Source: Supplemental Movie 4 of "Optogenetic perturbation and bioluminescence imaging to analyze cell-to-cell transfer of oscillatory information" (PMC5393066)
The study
The authors combine blue-light control of gene expression with single-cell bioluminescence imaging in cultured mouse C2C12 myoblast lines, to study how cells send and receive time-varying Notch signals. Hes1 is a Notch effector that represses its own transcription; Dll1 is a Notch ligand.

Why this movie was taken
It is the sustained-light condition of a sender-receiver co-culture assay; a companion movie uses periodic light pulses. Sender cells make Dll1 when lit (hGAVPO/UAS system). Receiver cells are not light-controlled and carry destabilised luciferase driven by the Hes1 promoter, so brightness reports Hes1 promoter activity. Sustained light means 5 s of blue light every 5 min. Left: luminescence (grey). Right: the same field with tracked cells coloured by the phase of their reporter signal, computed from smoothed traces by Hilbert transform; the colour key is not shown. The blue square at upper right of each panel marks illumination. White numbers are hours since illumination began (0.0 to 33.2 h). No scale bar is shown.

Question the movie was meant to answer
How does Hes1 reporter activity in individual receiver cells behave over time, and how do cells compare with one another, under sustained light?

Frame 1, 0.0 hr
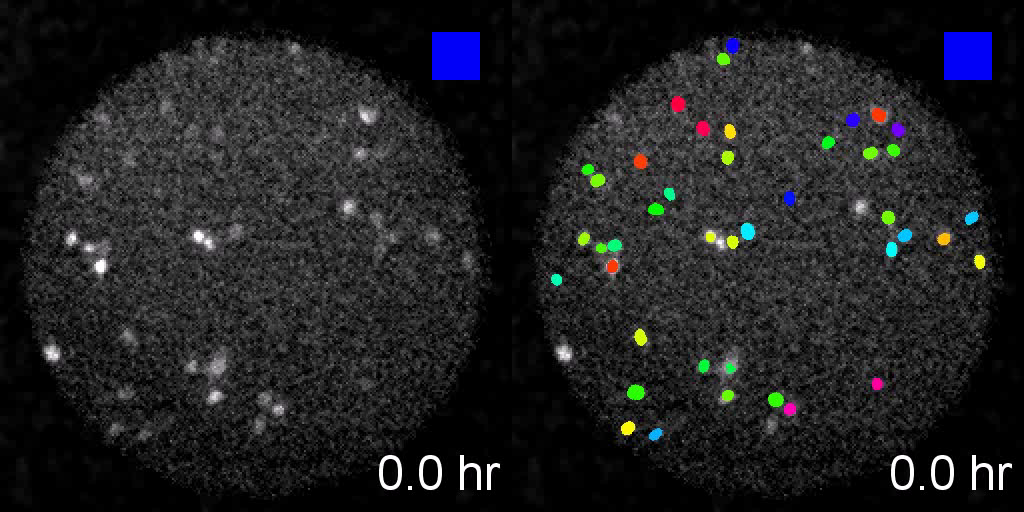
Receiver myoblasts here are about to be signalled to by neighbouring sender cells, which give no luminescence and so cannot be seen. Blue light makes hGAVPO dimerise and bind UAS, so senders transcribe Dll1. At points of contact, Dll1 engages Notch on a receiver, the Notch intracellular domain is cleaved free, enters the nucleus and, with RBPJ, activates Hes1. Hes1 protein then represses its own promoter; because Hes1 mRNA and protein are short-lived, this delayed feedback is known from other work to oscillate with a period of roughly 2–3 h. Destabilised luciferase follows the promoter's rises and falls with some lag. Sustained light supplies drive with no imposed rhythm, so the test is whether receivers still pulse, and whether they do so together.

At time zero, light-induced Dll1 has had no time to be made, so this is the starting state. A few receivers have strong Hes1 promoter activity while most tracked cells barely rise above background, probably reflecting basal or leaky Notch input, Notch-independent activity or differences in reporter expression. Many cells share a similar range of phases, but others are scattered around the cycle, even among close neighbours, so the population is not uniformly synchronised. Phases are least reliable at the start of a trace and in dim cells.

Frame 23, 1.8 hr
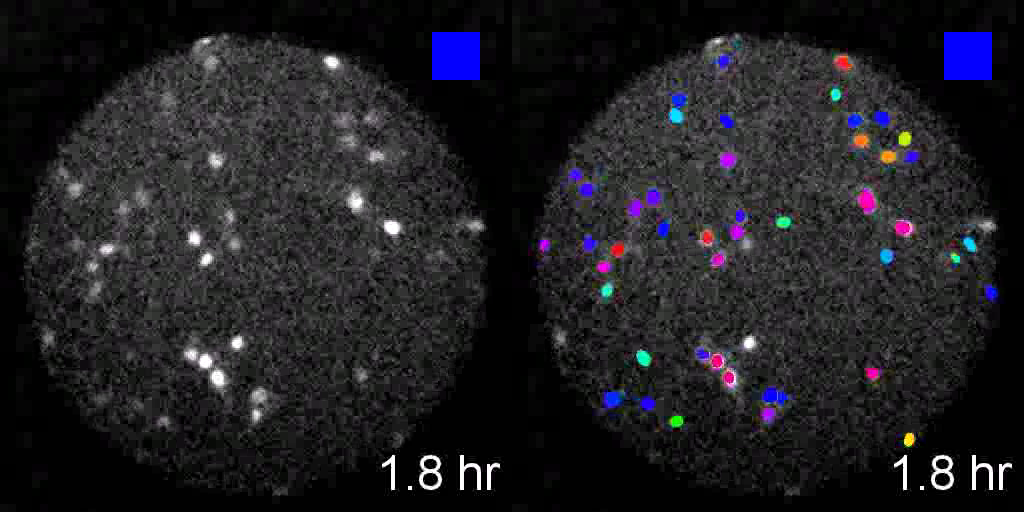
Individual receivers are switching the Hes1 promoter on and off, and by 1.8 h a larger subset is strongly active. One cell near the lower-left margin brightens, peaks at about 0.9 h, then fades, while a bright cell in the left-hand group at the start loses its signal. Decline within an hour or so fits Hes1 repressing its promoter while unstable luciferase is degraded. Meanwhile, neighbours in the lower-centre cluster and two cells at the right brighten.

These strongly active cells share similar phase values, apparently near the peak. Many dimmer cells have advanced through the cycle in the same direction and appear to be approaching that state, but others remain well out of step, so synchrony is only partial. The later rise could be the first response to newly made Dll1, given the time needed for transcription, translation and delivery to the membrane. Because many cells shared a phase range before Dll1 could build up, ongoing pulsing may also contribute; one cycle cannot separate these.

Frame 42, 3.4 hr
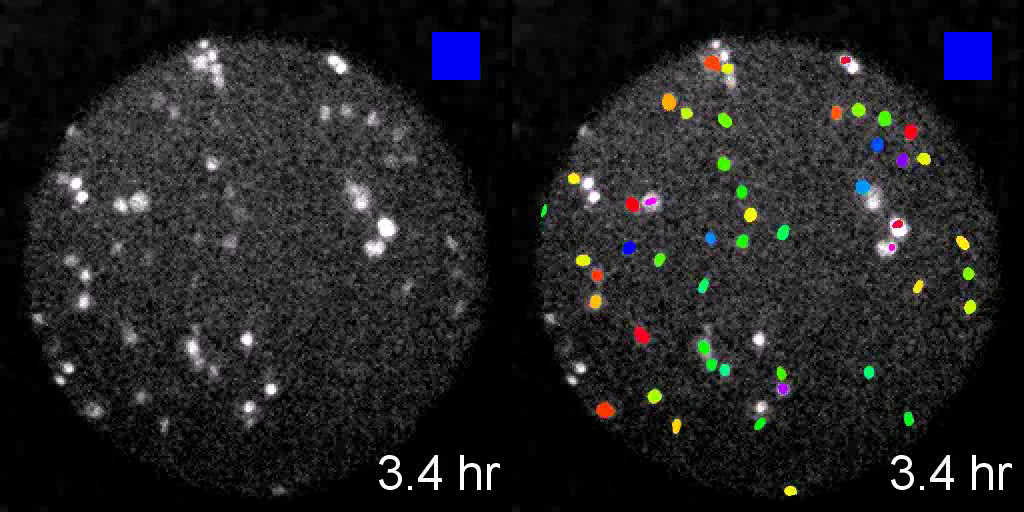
Many receivers complete a common Hes1 promoter pulse in this interval, so on and off switching continues although the light drive carries no slow rhythm. The cells that lagged at 1.8 h passed through the bright phase mostly between about 2.3 and 3.3 h; total reporter light peaks near 2.8 h at about three times its 1.2 h low. Many have now entered the falling part of their cycle. The upper-central column and the lower-centre group fade together, as expected if newly made Hes1 protein shuts the promoter while destabilised luciferase decays. The nearly matching phases of the lower-centre group may reflect shared signals, but a luminous process joining it at 2.3–2.9 h also suggests shared cytoplasm.

Synchrony remains partial. Several left-hand cells are only now just past their peak, and others are near or rising toward theirs. One receiver near the upper-right margin dims and re-brightens within about 1.6 h, quicker than the typical Hes1 period, unless an adjacent cell contributes. The common pulse fits a first Dll1 response: in the companion pulsed-light culture, receivers that were unaligned before light also gathered in phase over the roughly 4 h after the first pulse. Pre-existing alignment could still contribute here.

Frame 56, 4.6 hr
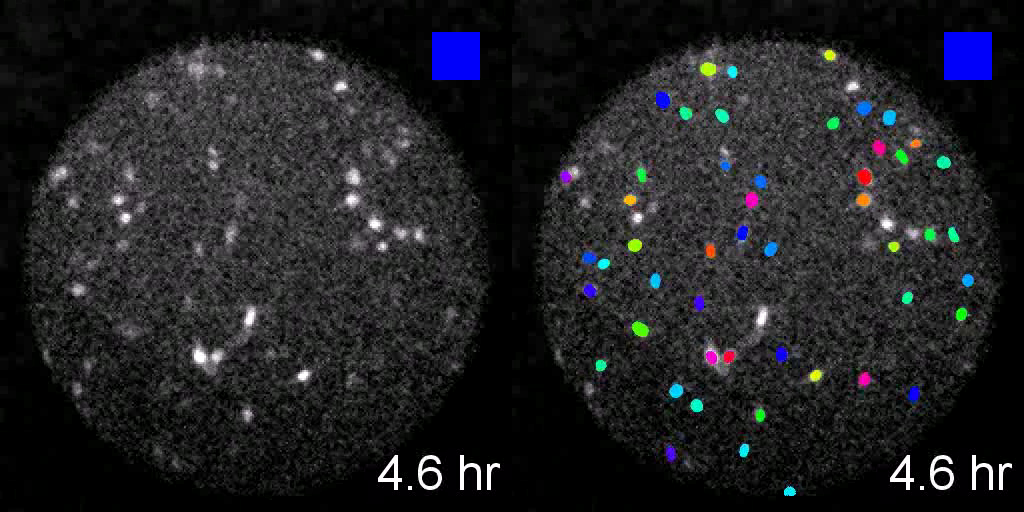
Many receivers are now in the low part of the Hes1 cycle, while some have already started another pulse, so the common pulse was not a one-off response to new ligand. The upper-central group fades mostly between 3.4 and 3.8 h, and the strong right-hand group and lower-left margin cells dim more gradually, consistent with Hes1 repression and luciferase decay. Meanwhile the lower-centre pair passes its trough and is bright again by 4.6 h, about 2–2.5 h after its previous peak, as expected if Hes1 protein has decayed enough to release its promoter.

The pair stays nearly in phase, and a bright untracked cell now reaches it with a luminous process. That could carry contact-dependent signals, but shared descent or shared cytoplasm would also explain the match. Synchrony remains partial: most cells occupy phases from trough to early rise, while a few at the right are near peak as neighbours lag.

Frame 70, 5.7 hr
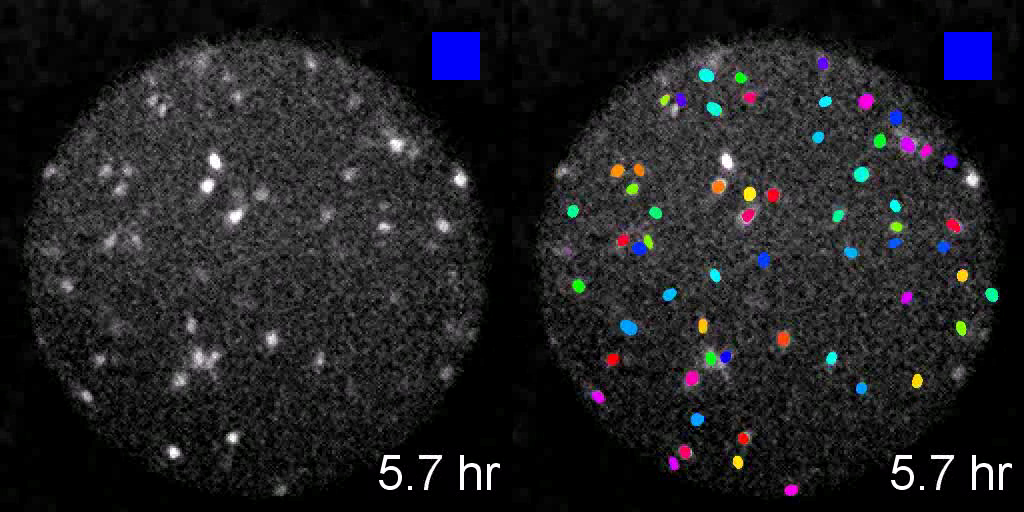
Receivers are trading places in the Hes1 cycle. The upper-central group, in its trough at 4.6 h, climbs steadily from about 5.0 h, and two or three of its cells are among the brightest by 5.7 h, with phases moving through or just past peak. This second pulse, roughly 2.5–3 h after their previous one, fits Hes1 protein decaying until its promoter is released. Two cells near the lower margin and others at the upper right also rise, while the right-hand group fades, as expected if newly made Hes1 now represses it.

The lower-centre pair dims as well, but the right-hand partner pulls well ahead in phase. That weakens my suggestion of shared cytoplasm; two separate oscillators drifting apart is more likely, although their signals overlap. The luminous neighbour with the process also fades.

Phases now span the whole cycle, even among neighbours. Sustained drive therefore permits repeated pulsing without holding cells together, probably because their periods and Dll1 contacts differ.

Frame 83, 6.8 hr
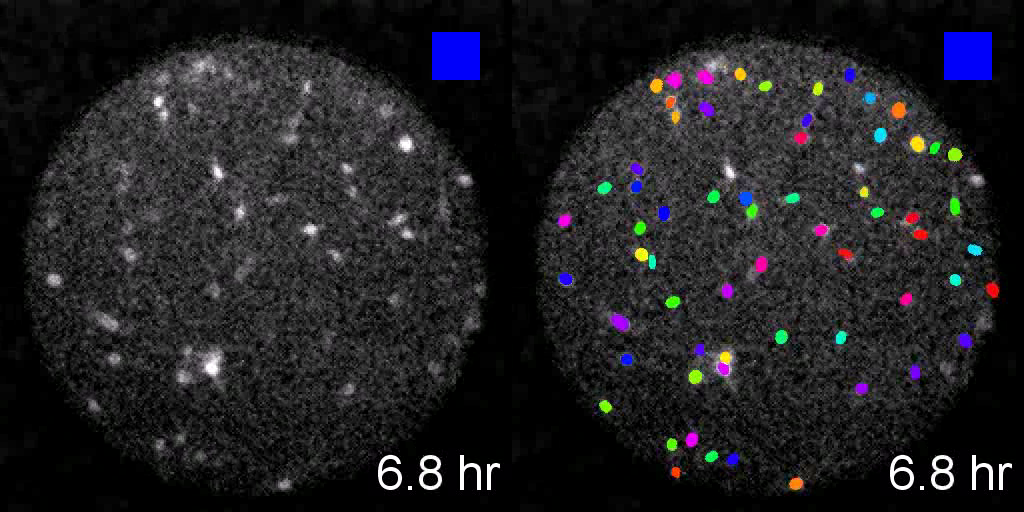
Receivers are handing the active state from one set of cells to another, as expected of independent Hes1 feedback loops under steady drive. Two tracked upper-central cells, bright at 5.7 h, fade one after the other by about 6.5–6.8 h. The two lower-margin cells fade too, probably as accumulated Hes1 shuts the promoter and the reporter decays. Meanwhile a centre-right cell climbs from dim to near peak within the hour, and others at the right and upper left brighten, presumably as their earlier repression lifts.

The lower-centre pair passes another trough and is bright again by 6.8 h, about 2.2 h after its 4.6 h peak. The right-hand partner still leads by roughly a third of a cycle, so the gap has held rather than widened; "drifting apart" was too strong.

The bright upper-right cell, which rose from near background at about 4.8 h, advances past its peak yet stays luminous, as expected if luciferase outlasts the promoter's activity. Phases still span the cycle, with no population-wide pulse.

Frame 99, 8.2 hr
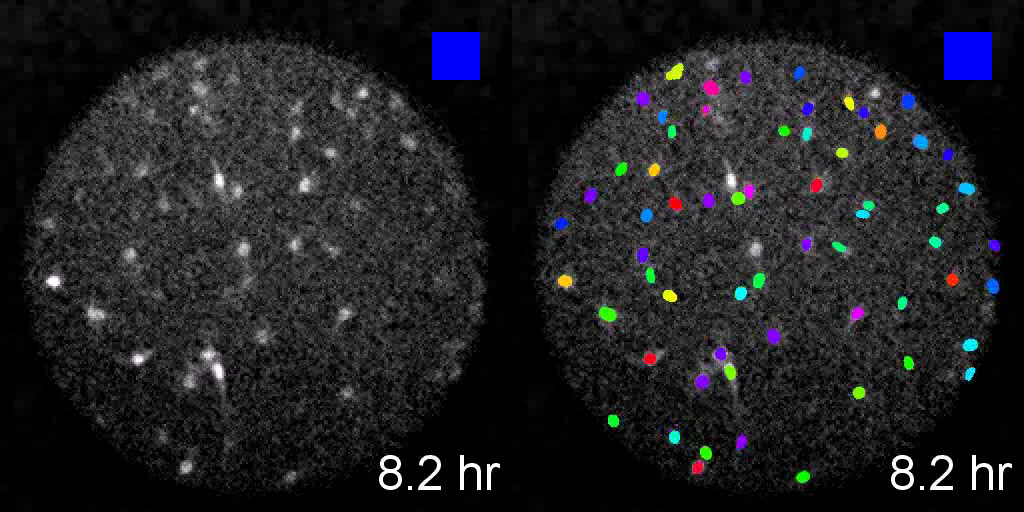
Receivers keep cycling under constant drive, with the pulse now strongest in different cells. The left-margin receiver brightens by 7.1 h and is still luminous at 8.2 h though past its peak phase, so reporter decay probably lags promoter shut-off. A lower-left cell and one right of centre climb from trough to near peak by 8.2 h, presumably as their Hes1 protein decays. Meanwhile the two strong right-hand cells fade, as expected of renewed self-repression. The bright upper-right cell also fades, losing most of its light between about 6.8 and 7.6 h, so its afterglow past peak lasted less than an hour.

In the lower-centre pair, one partner passes its trough and starts rising while the other stays bright past its peak, widening their gap from about a third to half a cycle. Two touching upper-central receivers are similarly far apart. Contact therefore doesn't lock neighbours in phase here; separate clocks are the simplest explanation, although mutual Notch inhibition could also favour opposition.

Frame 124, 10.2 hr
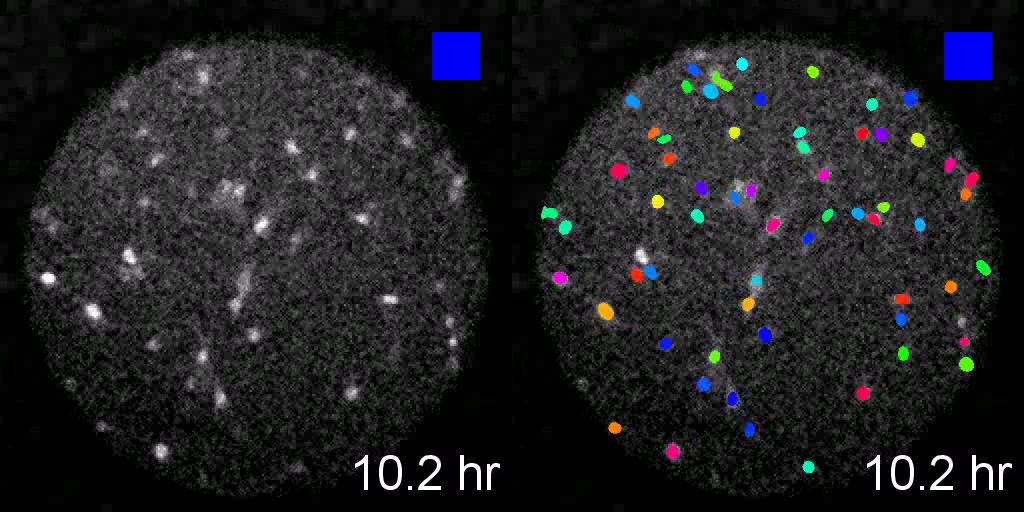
Receivers go on pulsing through their own Hes1 feedback. A cell below centre peaks around 8.5–8.8 h and fades, its phase covering most of a cycle within 2 h. The left-margin receiver sinks to a trough, then is strongly active again by 10.2 h, roughly 2.5 h after its last pulse. Both fit Hes1 protein shutting the promoter, then decaying until it reopens.

Phase gaps between neighbours also change. In the lower-centre pair, one partner lingers in its falling phase while the other peaks and catches up, so the half-cycle gap narrows to about a quarter by 9.5 h; it then reopens to about 0.4 of a cycle by 10.2 h as the first passes its trough and rises. The two cells also move apart. A gap that comes and goes argues against stable locking, in phase or in opposition, and weakens my mutual-inhibition idea without excluding it. An upper-right pair peaks in sequence and then converges, while two touching central cells brighten together by 9.6 h. Variable cycle lengths could produce all this by chance; Notch coupling remains possible.

Not all pulses are brief: a left-hand receiver stays bright from about 8.8 h, perhaps through stronger Notch input. Phases still span the cycle population-wide.

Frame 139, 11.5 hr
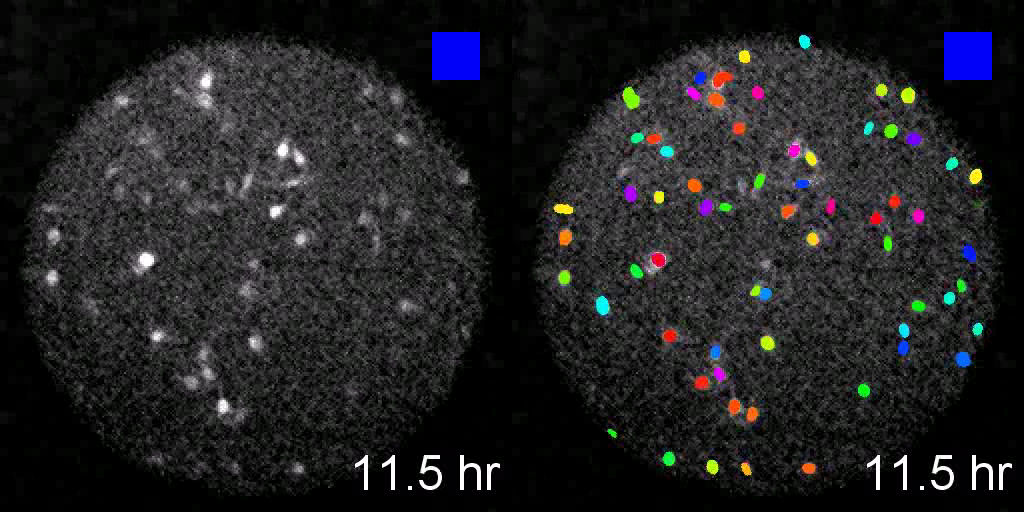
Receivers across the lower centre enter a pulse nearly together: four or five cells climb from just after their trough at 10.2 h to peak at about 11.0–11.4 h. Similar timing could reflect shared descent, shared Dll1 exposure or chance. One receiver in their midst stays far out of step, so local conditions don't dictate phase.

Most right-hand receivers fade by about 11 h and reach troughs or early rises, as expected of Hes1 self-repression. Two neighbouring upper-central cells begin nearly in phase, but one peaks first and leads by about a quarter to a third of a cycle at 11.5 h, again suggesting that proximity doesn't lock their clocks.

One left-hand receiver dims steadily after 10.2 h, while another nearby becomes the brightest cell. Its prolonged signal may reflect stronger Notch input or slower feedback, but its phase is uncertain because the tracking marker reaches it only around 10.7 h. Sustained drive thus supports temporary local coherence without population-wide synchrony.

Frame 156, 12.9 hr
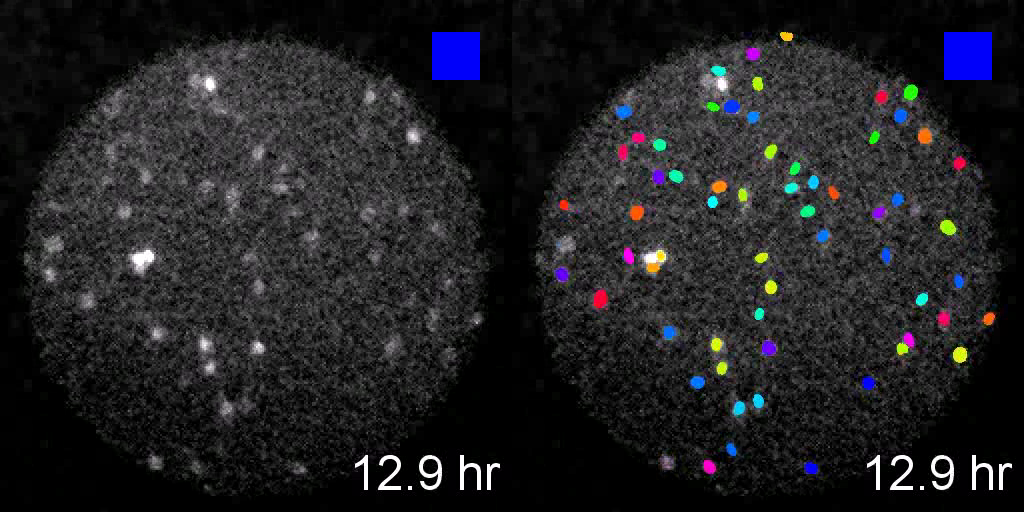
Receivers that pulsed near 11 h now shut their Hes1 promoter, and the active state passes to cells that were behind them. The upper-central group fades between about 11.7 and 12.7 h as its phases move past peak, and the lower-centre cells that peaked together also dim, as expected of Hes1 self-repression and luciferase decay. The neighbours in their midst that lagged brighten to a peak around 12.4–12.7 h, more than an hour later, so the local coherence included only part of the cluster. One upper-right receiver climbs to peak from about 12 h.

The very bright left-hand cell enlarges from about 11.8 h, then resolves into two adjoining bright bodies by 12.7–12.9 h, with a dimmer third cell just beneath them. This is probably a division, though overlapping cells could look similar. Only the right-hand body keeps the original marker; a second marker follows the third cell, so sister phases cannot be compared. A cell preparing to divide changes shape and spreads its light, so my stronger-Notch or slower-feedback reading is less secure; its abrupt phase jump near 11.7 h also looks like a tracking change. Population-wide, phases still span the cycle.

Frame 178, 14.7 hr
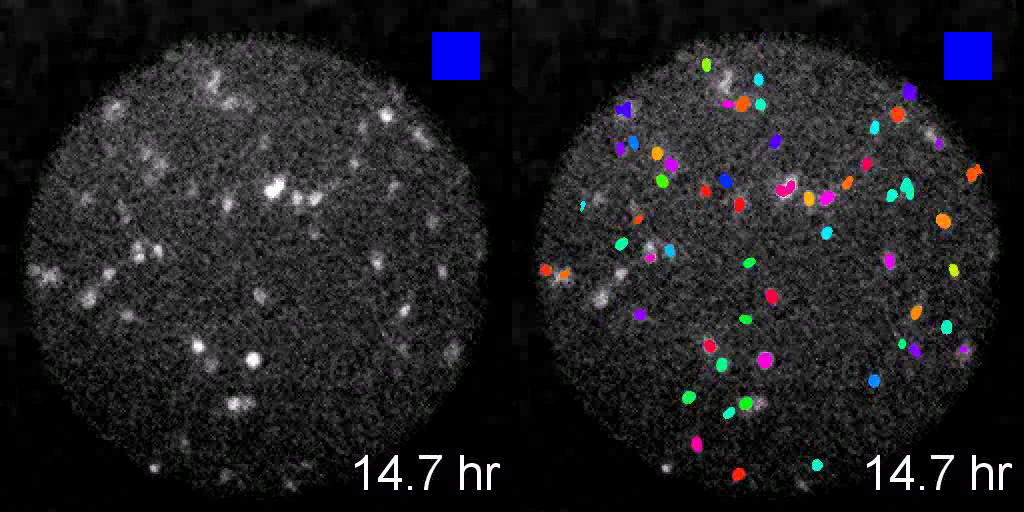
Receivers in the upper-central group start a fresh, roughly shared Hes1 pulse: from about 13.8 h several rise together, and by 14.7 h they sit near or just past peak, one far brighter than its neighbours. Such local alignment would follow if Hes1 protein cleared in them at similar times, through common ancestry, shared Dll1 exposure or chance. The brightest may instead be two overlapping cells or one rounding up.

Alignment is also lost. Two lower-centre neighbours start nearly in phase; one climbs to peak by 14.7 h while the other lingers in its trough and early rise. A third, close by, runs through almost a whole phase cycle in about 1.2 h yet stays bright, so its modulation is shallow and its phase less trustworthy.

The two bright left-hand bodies move apart and dim gradually from about 13.5 h, which supports division. The left body still carries no marker, so the timing of the probable sisters cannot be compared.

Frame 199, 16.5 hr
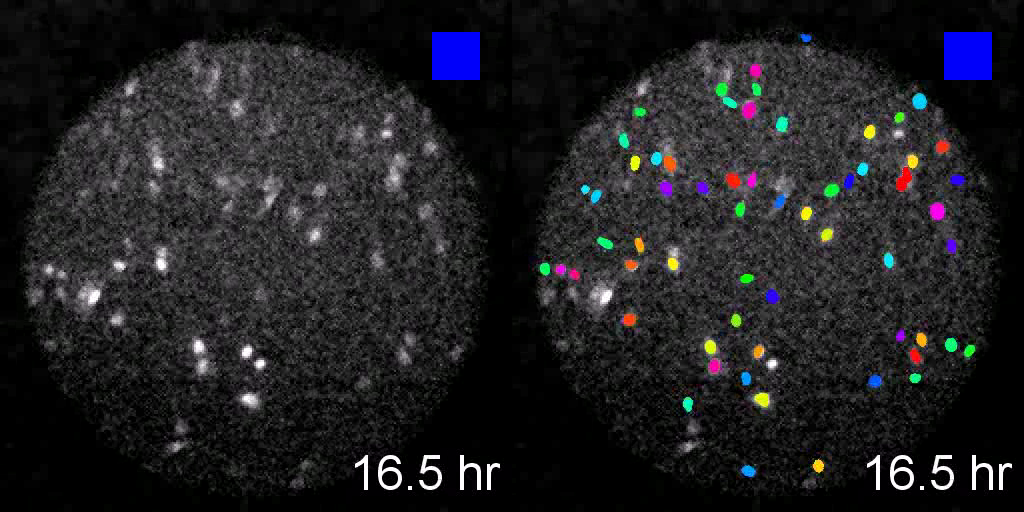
Receivers continue to hand the active state around, and some bright signals now probably also reflect the cell cycle. The brightest upper-central cell passes its peak and fades by about 15.9 h without separating into two, so an ordinary Hes1 pulse now fits better than the mitotic rounding I suggested. A receiver just below it, in its trough at 14.7 h, peaks more than an hour later, around 15.9–16.2 h. A close right-hand pair climbs from trough to near peak with similar timing, showing that local coherence still arises as well as disappears.

The bright lower-centre cell broadens and then resolves into two compact bodies between 15.7 and 16.2 h, probably by division. Its phase jumps from near peak to near trough within 0.3 h beforehand while it stays luminous, so its apparent peak at 14.7 h is weaker evidence for a Hes1 cycle than I implied. Only one body carries a marker, so sister synchrony cannot be tested. Across the population, phases still span the cycle.

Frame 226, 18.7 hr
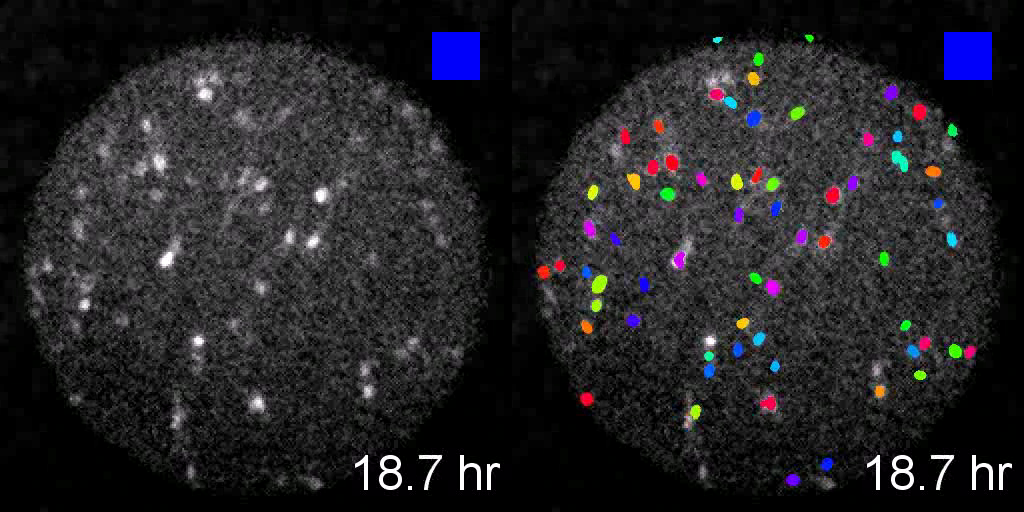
Receivers continue to self-repress and recover. A cell left of centre dims after 16.5 h, reaches its trough at about 17.2 h and is near peak again by 18.7 h, as expected if its Hes1 protein decays and frees the promoter. A lower-centre cell recovers similarly, and two centre-right cells climb to peak nearly together. The right-hand pair that peaked around 16.5 h fades to trough or early rise, so phases still span the cycle.

Sister synchrony can now be examined: by 17.2 h both bodies from the earlier lower-centre division are tracked. They dim together and pass their trough almost in phase, consistent with inheriting similar amounts of Hes1 and Notch signal, although one short trace proves little. A second lower-centre cell gives a counterexample. It becomes diffuse at 17.4–17.6 h and resolves into two at about 18.2 h, probably by dividing; one body then fades while the other stays brilliant, so probable sisters can also differ almost at once.

A lower-right receiver is bright and compact at 18.0 h, then resolves into two bodies that dim by 18.7 h. This is probably another division, so its brightening may partly reflect shape change rather than promoter activity.

